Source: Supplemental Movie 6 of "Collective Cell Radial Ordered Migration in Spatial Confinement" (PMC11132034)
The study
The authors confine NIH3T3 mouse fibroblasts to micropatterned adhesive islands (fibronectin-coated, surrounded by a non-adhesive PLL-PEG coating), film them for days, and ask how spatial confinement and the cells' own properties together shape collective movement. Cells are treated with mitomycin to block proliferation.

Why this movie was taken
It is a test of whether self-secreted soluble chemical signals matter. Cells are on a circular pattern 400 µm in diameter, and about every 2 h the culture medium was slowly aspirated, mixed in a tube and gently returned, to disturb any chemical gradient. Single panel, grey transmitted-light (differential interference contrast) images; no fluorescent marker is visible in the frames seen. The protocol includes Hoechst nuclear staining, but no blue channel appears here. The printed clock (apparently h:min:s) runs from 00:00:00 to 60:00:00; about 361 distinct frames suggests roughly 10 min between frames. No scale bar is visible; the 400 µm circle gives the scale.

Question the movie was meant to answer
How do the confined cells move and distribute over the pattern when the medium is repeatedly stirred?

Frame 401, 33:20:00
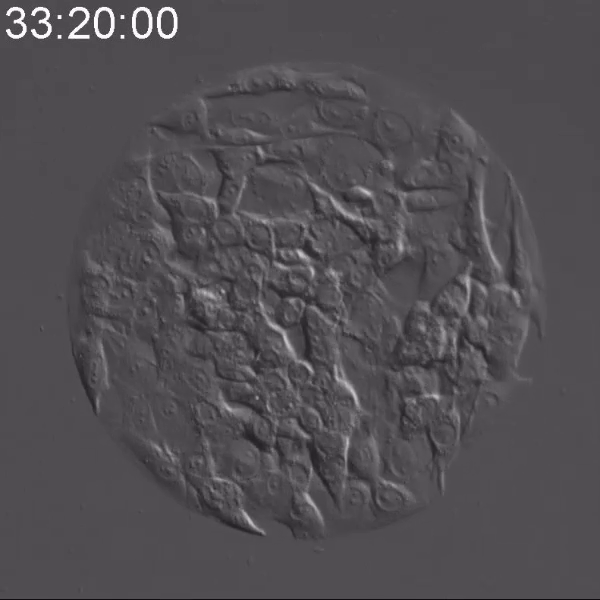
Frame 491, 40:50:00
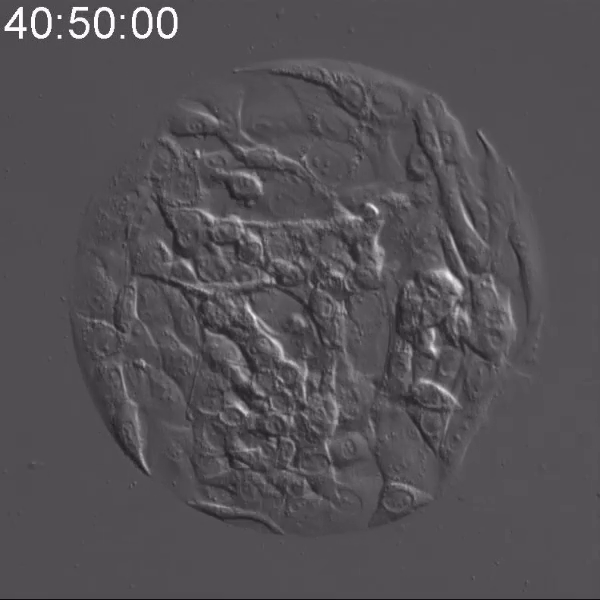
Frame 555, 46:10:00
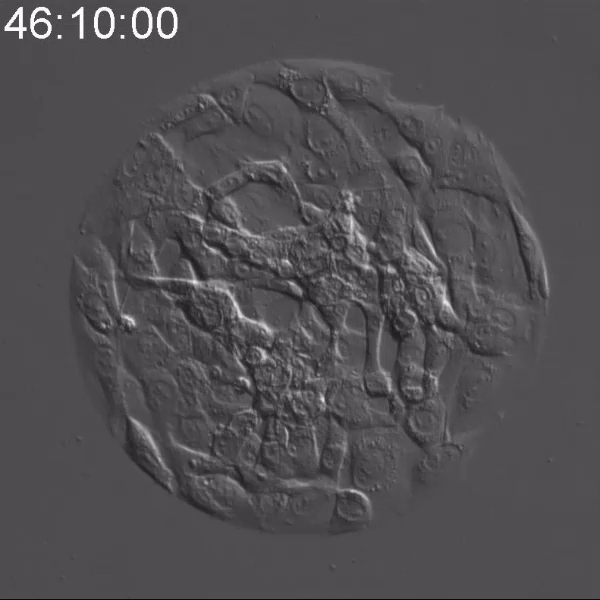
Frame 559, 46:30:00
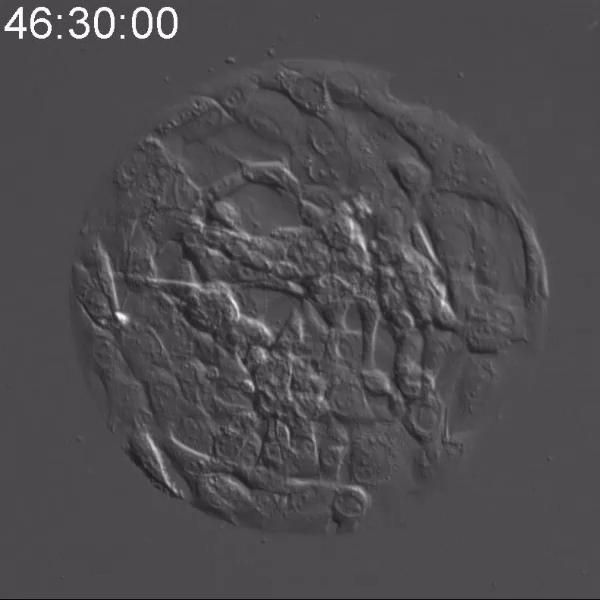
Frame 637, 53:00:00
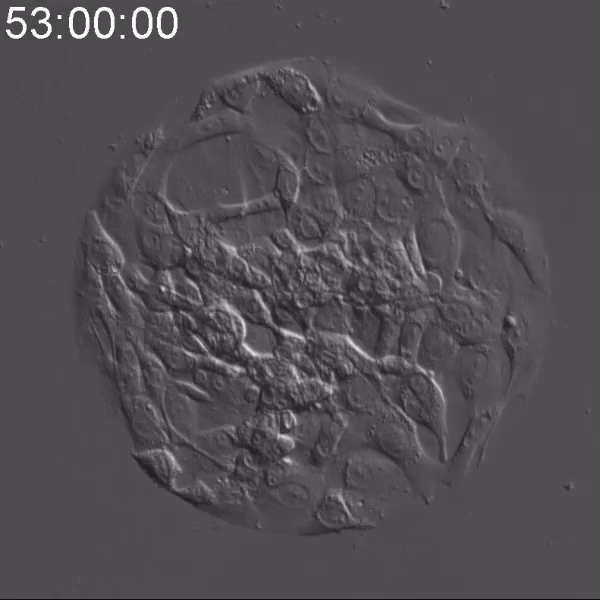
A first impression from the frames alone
A nearly single-layered fibroblast population separates into a thick mass and a very thin periphery despite repeated stirring. Early on, the cells fill gaps and line the rim. From about 33 h, crowded raised groups coexist with broad flat cells and smooth lanes, and by 60 h most of the raised cells form one body. The clumps do not simply respread into the free fibronectin beside them, which resembles dewetting driven by contractility and cell-cell adhesion. The notes report a similar central gathering in the unstirred companion, mostly after about 25 h. A shared delay would suggest a slow internal change, such as matrix deposition, stronger cadherin contacts or mitomycin-induced enlargement, rather than a stable soluble gradient. The dewetting mechanism and the timer are both inference.

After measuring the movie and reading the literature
Confined fibroblasts gather centrally despite repeated stirring
In the one stirred movie, mouse fibroblasts trapped on a round sticky patch slowly crowd into a central heap ringed by flatter cells, which is the result the paper itself reports; the proposed dewetting mechanism and late timer are not shown.

What cannot be tested comes first. There is one stirred disc, no height information, and no perturbation of contractility, cadherin or matrix. Dewetting, thickening and the timer are therefore not shown by these files.

What is seen, in 1 of 1 stirred disc, is a real separation. DIC relief, which followed the nuclear radial ratio in 2 of 2 movies with Hoechst (r=0.96), moved inward: inner/outer ratio 0.75 at 0 h, 1.20 at 24 h, 2.39 at 30 h and 3.15 at 60 h. Raised patches fused at 4 of 4 thresholds, the largest growing from 22-31% of the raised area at 12 h to 73-88% at 60 h. No frames repeat.

Several measurements go against the first reading. Rim cells move inward in 12 of 12 five-hour blocks, already at 0.75 um/h in the first, so 33 h is not the onset. Raised area at a fixed threshold stays at 0.40-0.44 after 24 h, so no contraction of the mass is seen. In the quadrant enlarged, the smooth lanes mostly hold broad flat cells rather than free fibronectin. Five or six patches still remain at 60 h.

Gathering repeats in 3 of 3 other calcium-containing movies opened and fails in 1 of 1 without calcium. Calcium removal disturbs cadherins and matrix contacts alike and so does not choose between them. For the timer, the interior half-rise falls at 31 h in both 400 um discs, but sustained rim flow begins at 0-5 h stirred and 10-15 h unstirred, from different spreading states. With one disc each, neither a shared nor a shifted onset is established.

The source paper reports this as its main phenomenon, and this condition in its Discussion, Movie S6 and Fig S9, which plots a central density peak and an inward-travelling front under stirring. It favours matrix-transmitted tension, argues against adhesion by simulation, and concedes that other models may fit. Dewetting-like condensation of confined fibroblasts is discussed for rat embryonic fibroblasts in PMC8478414, and multilayering of laterally confined, proliferating NIH3T3 cells in PMC9569372.

What is left is small: a count of patch fusion, and the fact that the stirred disc ended less gathered than the unstirred one (3.15 vs 8.67; peak outer speed 1.50 vs 2.37 um/h), although the paper calls it unaffected. At one disc each this prompts replicates and is not a finding.

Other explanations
Driver mechanisms within the best explanation (not mutually exclusive; none perturbed specifically):
(a) Active dewetting by contractility and cell-cell adhesion, about 20%. For: patches coalesce, rim thins, lost in 1 of 1 Ca-free disc. Against: no shrinkage of raised area at fixed threshold after 24 h; no clear opening onto bare substrate in the region enlarged; paper reports weak E-cadherin and no gathering from adhesion in its Potts simulations (Figs S7, S8 read by caption only). N-cadherin untested; Ca removal affects cadherin and matrix contacts alike, so S7 does not discriminate.
(b) Matrix-transmitted tension (paper's model), about 45%. For: simulations reproduce density, front and shape independence. Against: no matrix perturbation; authors concede other models may fit.
(c) Shared slow timer near 25-33 h, about 10%. For: interior half-rise at 31 h in 2 of 2 400 um discs; the paper's fronts reach the centre at roughly 20 h stirred (Fig S9) and 25 h unstirred (Fig 3c), a modest difference. Against: sustained rim flow starts at 0-5 h in S6 but 10-15 h in S1, rim half-change 20 vs 26 h. One disc each, and the starts differ in spreading state, so neither sharing nor a difference is established.
(d) Mitomycin enlargement, under 10%. For: rim nuclei enlarge in S1. Against: Ca-free disc does not gather; paper states independence from proliferation.
(e) Focus or lighting artefact, under 2%: Hoechst agreement and Fig S9.

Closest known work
Nearest: PMC11132034 (source, opened in full): same condition and conclusion. Left over here: only the counting of patch fusion and a per-disc stirred/unstirred comparison, n=1 each.
PMC8478414 (opened at matched passages): rat embryonic fibroblasts on 344 um circles; condensation to pattern centres on soft substrates, explicitly likened to active dewetting; rim radial alignment lost when contractility or adhesion is reduced. Differs: on rigid substrate most boundary cells stay peripheral, and its 3T3 cells showed no area difference between rim and interior at 48 h, which contrasts with the larger rim nuclei measured in S1.
PMC9569372 (opened at matched passages): NIH3T3 on small fibronectin rectangles become multilayered after 2 days and spheroidal by days 4-6, with proliferation from a single cell.
PMC10019763 (opened at matched passages): C2C12 multilayering with secreted matrix; proliferating.
PMC6753015 (tried, unavailable): active wetting with inducible E-cadherin, known only via PMC8478414.
PMC11285874 (search abstract only).

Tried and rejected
DIC relief as a height map: rejected. Shared late onset: not supported, but not excluded at n=1 each. First flow script failed and was replaced. S7 as a cadherin test: rejected. Relative-threshold raised area as evidence of no respreading: rejected; fixed threshold run instead, which starts high in S6 (0.78 at 0 h) because early isolated cells are also steep-edged. S5 three-panel ratios: masks exceed the stated square area, no background subtraction, so only direction is used; the indented panel dipped (1.85 to 1.35) before rising to 4.69. Stirring effect from S6-S1: not claimed.

